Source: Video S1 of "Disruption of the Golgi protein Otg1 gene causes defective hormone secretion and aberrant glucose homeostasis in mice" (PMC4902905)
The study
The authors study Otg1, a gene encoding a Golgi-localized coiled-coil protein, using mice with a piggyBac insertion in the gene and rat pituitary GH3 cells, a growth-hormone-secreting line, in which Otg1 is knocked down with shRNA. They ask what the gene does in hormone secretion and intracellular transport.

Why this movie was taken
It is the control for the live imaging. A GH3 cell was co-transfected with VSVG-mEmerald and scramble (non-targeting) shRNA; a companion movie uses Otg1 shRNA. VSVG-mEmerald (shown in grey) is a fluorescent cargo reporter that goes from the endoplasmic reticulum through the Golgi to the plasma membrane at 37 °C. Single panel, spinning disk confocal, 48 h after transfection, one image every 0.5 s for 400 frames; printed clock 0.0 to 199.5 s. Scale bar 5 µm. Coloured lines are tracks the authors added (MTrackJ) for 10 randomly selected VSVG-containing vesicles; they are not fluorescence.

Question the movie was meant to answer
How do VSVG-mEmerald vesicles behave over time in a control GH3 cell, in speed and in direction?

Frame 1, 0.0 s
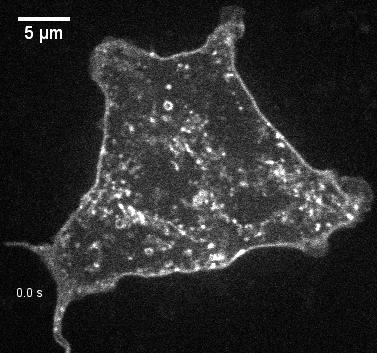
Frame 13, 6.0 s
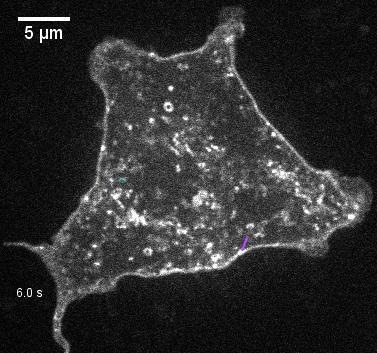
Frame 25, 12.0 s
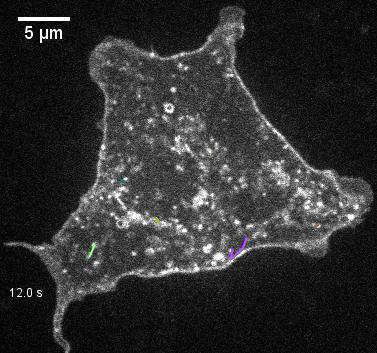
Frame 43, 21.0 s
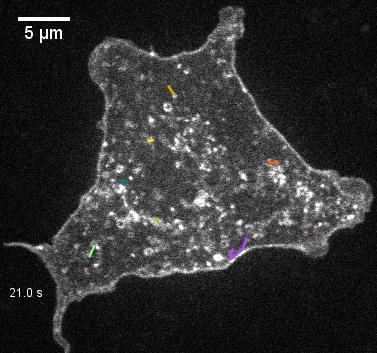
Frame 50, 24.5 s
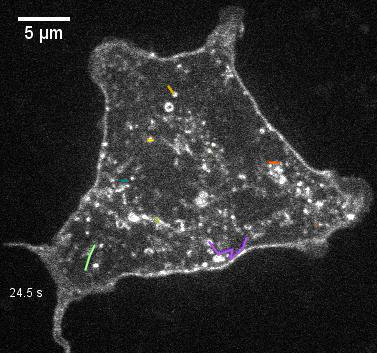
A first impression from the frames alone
Several track jumps end on puncta that were already present, so track speed and directness may reflect linking rather than transport. Seen: the roughly 3 µm jump by 24.5 s, the lower-left steps at 23 and 49.5 s, and the right-hand-cluster steps at 94.5 and 165 s all end where a punctum was visible beforehand, and no vesicle is seen crossing. Puncta that can be followed run at about 0.2-0.4 µm/s. Inference: in this crowded cell, sparse points can connect different vesicles. Because this is the control, such links would raise its apparent speed and range relative to a sparser or less mobile knockdown cell. This does not show that the published difference is wrong; very fast runs could be missed.

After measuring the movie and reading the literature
Vesicle track jumps: late marking and possible mislinks
In this one control cell, sudden steps in the hand-drawn vesicle tracks are a mixture: about a quarter are real vesicle movements drawn late, about a third end on a spot already there with no vesicle seen crossing, and the rest cannot be judged, so the published speeds cannot be checked from the movie alone.

Two tests come first because they failed: automatic back-tracing and best-path scoring could not recover crossings plainly visible in kymographs. What follows is therefore an unblinded count by eye in one control cell, with one knockdown cell for comparison.

Vesicles were tracked by hand and the tracks drawn on the movie. The first reader saw lines jump onto puncta already there and suspected that different vesicles had been joined. The jumps exist: 32 steps of 0.7-1.9 um in the control, against one of that size in the knockdown. On 22 clean segments the destination held a punctum beforehand 52% of the time, against 19% at equally distant points. Late drawing would also give this.

Kymographs divide the steps. In 8 of 32, from 3 of 10 tracks, one punctum travels along or part of the gap before the line catches up. The step at 94.5 s, which the reader named, is one of these: the punctum had moved out some 40 frames before the line. Two more are partial. In 10 of 32 the destination is occupied beforehand and no crossing is seen. Twelve cannot be judged. So late marking is shown for some steps, not for most.

The strongest change of identity is near the lower membrane. The track lands beside a stationary blob at 24.0 s and half a second later on a separate punctum already visible and slowly moving, while the blob remains. Taken literally this is 3.4 um/s. A weaker case occurs at frame 20.

The knockdown evidence partly favours the reader: all three of its steps look like one moving punctum, and automatic tracks break more often in control. Against the reader, puncta density is similar or lower in control (0.258 v 0.253 per um2 at the lowest threshold), and step-limited tracking still finds control vesicles more mobile (0.025-0.034 v 0.016-0.019 um/s), also after noise is added to the knockdown (0.029 v 0.020). With one cell per group this neither confirms nor refutes the published 0.186 v 0.068 um/s.

The paper reports MTrackJ speeds; the passages read give no point interval, step limit or blinding. Fig. 5 and Fig. S4 were examined; Fig. 5c-f shows the same angular tracks. Linking error in dense fields is well known.

Conclusion: a manual-tracking artefact of known kind, mixing late marking with probable identity switches in unknown proportion. The cause, and the effect on published speeds, remain untested without the MTrackJ point tables.

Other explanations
1. Linking of different vesicles is common and inflates control speed (first reader). For: 10 of 32 steps have an occupied destination and no visible crossing, against 0 of 3 in knockdown; automatic control tracks end more often (367 of 2699 10-frame starts v 223 of 3777; ratio). Against: 8 clear crossings; f190 refuted; nearest-neighbour links at 2.5-12.5 s sampling wrong in 0.5-4.5% (control, thresholds 4-5) of followable puncta, a test that sees only puncta the tracker keeps. About 35% as the main cause of the steps.
2. Real unresolved runs above 1 um per 0.5 s. Against: the f50 destination was already visible. A step-limited tracker cannot exclude them. About 5%.
3. Greater crowding in control. Against: 0.258 v 0.253 puncta/um2 at threshold 4, and fewer in control at 5 and 7. Haze and noise differ, so visual crowding is not excluded.
4. The published difference is wholly a linking artefact. Against: step-limited mean 5-s speed 0.025/0.030/0.034 (control) v 0.016/0.017/0.019 um/s at 3/5/8 px; 0.029 v 0.020 with noise added to knockdown; MSD at 5 s minus 0.5 s 0.034 v 0.014 um2 at threshold 5, but 0.020 v 0.013 with only 48 control tracks at threshold 7. n = 1 cell per group, so this is no test of the 11 v 11 result.

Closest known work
PMC5907143 (opened) is nearest: linking errors are inevitable when movement between samples is comparable to particle spacing. Same principle; differs in automated single-molecule tracking, with diffusion underestimated. PMC5809147, Spot-On (opened): high density gives tracking errors and wrong displacements. PMC10419233 (opened): cites the Otg1 mouse result; no re-tracking in passages read. PMC4902905 (opened): the source. PMC4892463: abstract only. One search for a re-analysis found none. Left as new: only a step-by-step count for this one movie.

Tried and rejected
Claim that late drawing explains most steps: withdrawn (8 of 32 counted). First occupancy figures: replaced, since 7 destinations lay under the overlay and 3 first segments had unknown direction. Backward tracing (1.38 um miss at the visible f102 crossing) and best-path scoring: failed their positive cases. Short kymographs: misleading for f190, replaced by whole-interval ones. Occupancy alone: not diagnostic. Comparing 32 with 3 steps as like with like: corrected to 32 v 1 at 0.68 um. MTrackJ speeds from the overlay: not computed, since retraced and stationary points are invisible. Automatic speeds omit areas under the overlay and are not comparable in absolute value with published means.

